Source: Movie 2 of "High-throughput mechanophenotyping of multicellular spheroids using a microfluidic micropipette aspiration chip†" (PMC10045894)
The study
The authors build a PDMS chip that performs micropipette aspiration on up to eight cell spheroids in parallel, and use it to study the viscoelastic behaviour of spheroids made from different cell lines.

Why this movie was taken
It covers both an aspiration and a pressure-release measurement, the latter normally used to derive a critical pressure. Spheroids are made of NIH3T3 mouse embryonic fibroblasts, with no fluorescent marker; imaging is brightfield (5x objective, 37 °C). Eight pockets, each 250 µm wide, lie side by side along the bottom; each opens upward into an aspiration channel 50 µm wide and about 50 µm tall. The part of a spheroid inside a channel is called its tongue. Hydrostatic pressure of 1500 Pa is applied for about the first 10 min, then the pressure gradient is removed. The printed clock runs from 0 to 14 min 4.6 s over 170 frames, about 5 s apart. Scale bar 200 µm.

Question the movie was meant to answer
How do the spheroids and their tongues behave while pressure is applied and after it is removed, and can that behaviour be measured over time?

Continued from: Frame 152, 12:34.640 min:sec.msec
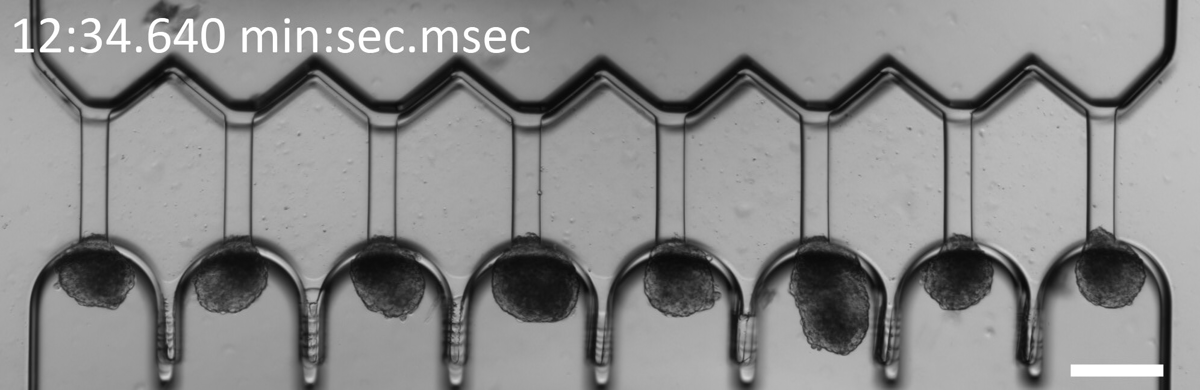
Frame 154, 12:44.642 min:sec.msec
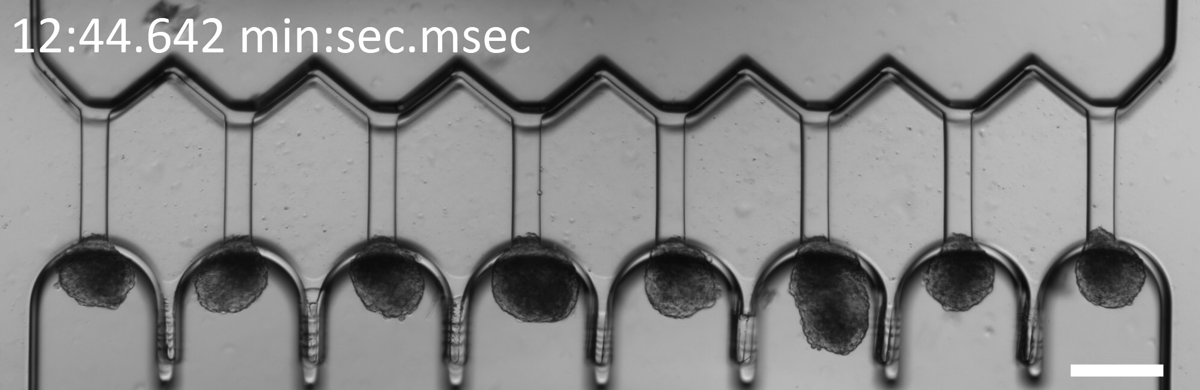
The second, fifth and seventh spheroids are being jolted by an outside force, most likely a brief flow or pressure pulse, and then reseat. Partway through the interval these three tissues blur while the other five and the channel walls stay sharp, so the chip as a whole is not shaking. They move too fast for one exposure to freeze, far faster than cell sorting or typical actomyosin contraction. The seventh's lower edge reaches roughly 10 µm deeper into its pocket, though blur exaggerates this, and within five seconds all three are almost back where they began.

The tissues keep nearly the same outlines and no cells detach, so cell contacts hold and each spheroid moves as a coherent body with little lasting strain. The pulse acts as an unplanned adhesion test: the fifth is also loosely held, whereas the others are probably retained by wall adhesion or a tighter seat. The earlier push was therefore probably not isolated; fluctuations continue.

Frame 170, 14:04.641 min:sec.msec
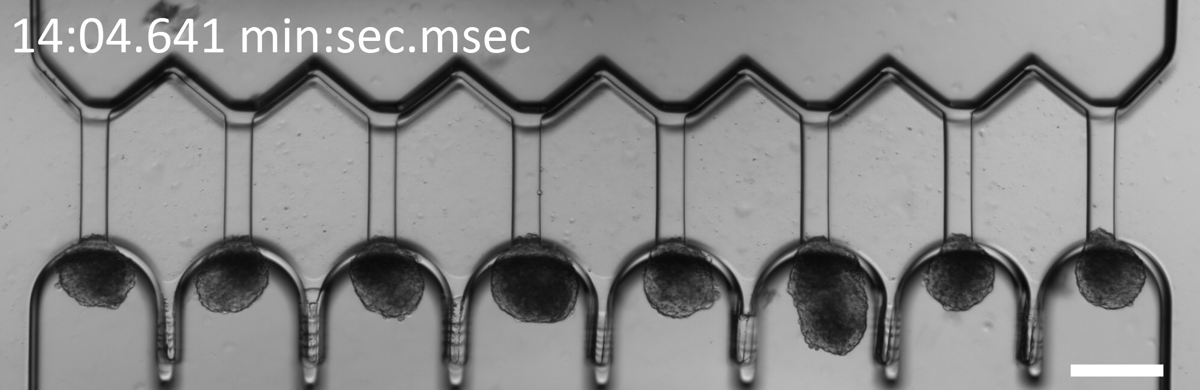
The spheroids have almost stopped changing shape, so the visible recovery is essentially over by four minutes after release began. Over these 80 s every tongue front stays within about 1 µm. The eighth's pointed tip sinks by about that much but persists. The sixth's lower lobe drifts roughly 5 µm back toward its channel axis, yet its lobes stay joined, tilted and distinct, with any smoothing of their outline too small to count as fusion.

The loosely held second, fifth and seventh spheroids remain seated, with no lasting displacement from further flow pulses. Surface tension should still favour rounder tissues, but wall contact, remodelled junctions and internal viscosity probably make further reshaping too slow to see here.

Taken together, the movie shows fast entry, slowing creep that settles into a small steady advance, then rapid recoil and slower relaxation. The aspiration phase can be measured in parallel in all eight tissues. The retraction cannot be used the same way: its fastest part falls within a few frames taken five seconds apart, overlaps a possible pressure fall and mixes with whole-spheroid movement, so it gives no reliable retraction rate or critical pressure.

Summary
Adhesion and actomyosin tension make each fibroblast spheroid a cohesive viscoelastic tissue that stores some suction-induced strain and dissipates the rest. At time zero the spheroids are undeformed. By 4.6 s suction has seated them, and by 14.6 s all have tongues about 30–50 µm long. Creep then slows: tongues gain 12–20 µm by 2:05 and 5–8 µm more by 3:55. It does not stop. From about 6 min to release every tongue advances at a nearly constant 0.025–0.035 µm/s, reaching roughly 65–75 µm (the eighth about 90 µm). This steady tail suggests viscous flow of cells past one another on top of elastic stretch, though a very slow elastic relaxation could look alike.

Recoil begins at 10:09.6, at first equally in all eight. Five tongues then retreat 30–40 µm in ten seconds while the first, fourth and eighth lag, probably as elastic strain is released and surface tension pulls. Slower recovery continues for about a minute and leaves low caps at the mouths. At 12:14–12:19 and again near 12:40 the loosely held spheroids shift as whole bodies, probably pushed by flow. By 14:05 shape is almost steady. No cells visibly detach.

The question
Answered for aspiration, not for retraction. Under pressure, tongues enter fast, then creep ever more slowly toward a steady rate, and fronts can be followed in all eight channels at once, so this phase is measurable; seating overlaps elastic entry in the first frames. After release most of the retreat takes place within about 20 s, in a handful of frames, accelerates at first as if pressure were still falling, and is mixed with 17–27 µm of body movement. It therefore gives no usable retraction curve, rate or critical pressure.

The companion movies narrow the cause. An MCF10A tongue left under 100 Pa of suction still retreats about 97 µm in 20 s, so backflow is not needed for fast retraction. In a chip without pluronic coating, an MCF10A tongue retreats about 39 µm in 20 s and 64 µm in 40 s, so fast retraction does not depend on the coating either. Both use another cell line and one spheroid each, so they do not exclude a flow contribution here.

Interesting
The eighth spheroid forms a pointed tip by 4.6 s, nearly fills its channel under load, and is pointed again after release through 14:05. A stiff or strongly adherent cell cluster could cause this. Its return is clear, the cause a guess. Labelling actin and cadherin, and comparing wall coatings, would separate these.

The second, fifth and seventh spheroids jolt at 12:34–12:44 while the others stay put. Retention at the mouth differs between spheroids, through wall adhesion or seating fit; I am moderately confident of the difference, not of its cause. Controlled flow pulses with integrin-blocking antibodies or altered wall coating would test it.

The sixth tissue's two lobes stay joined but distinct through loading and release, even as they pivot and tilt. Their junction is strong, yet fusion is too slow to see in 14 minutes. I am confident of the cohesion, less so that these were two spheroids. Differently labelled spheroids, fused for set times and then aspirated, could show how junction strength grows relative to cell mixing.

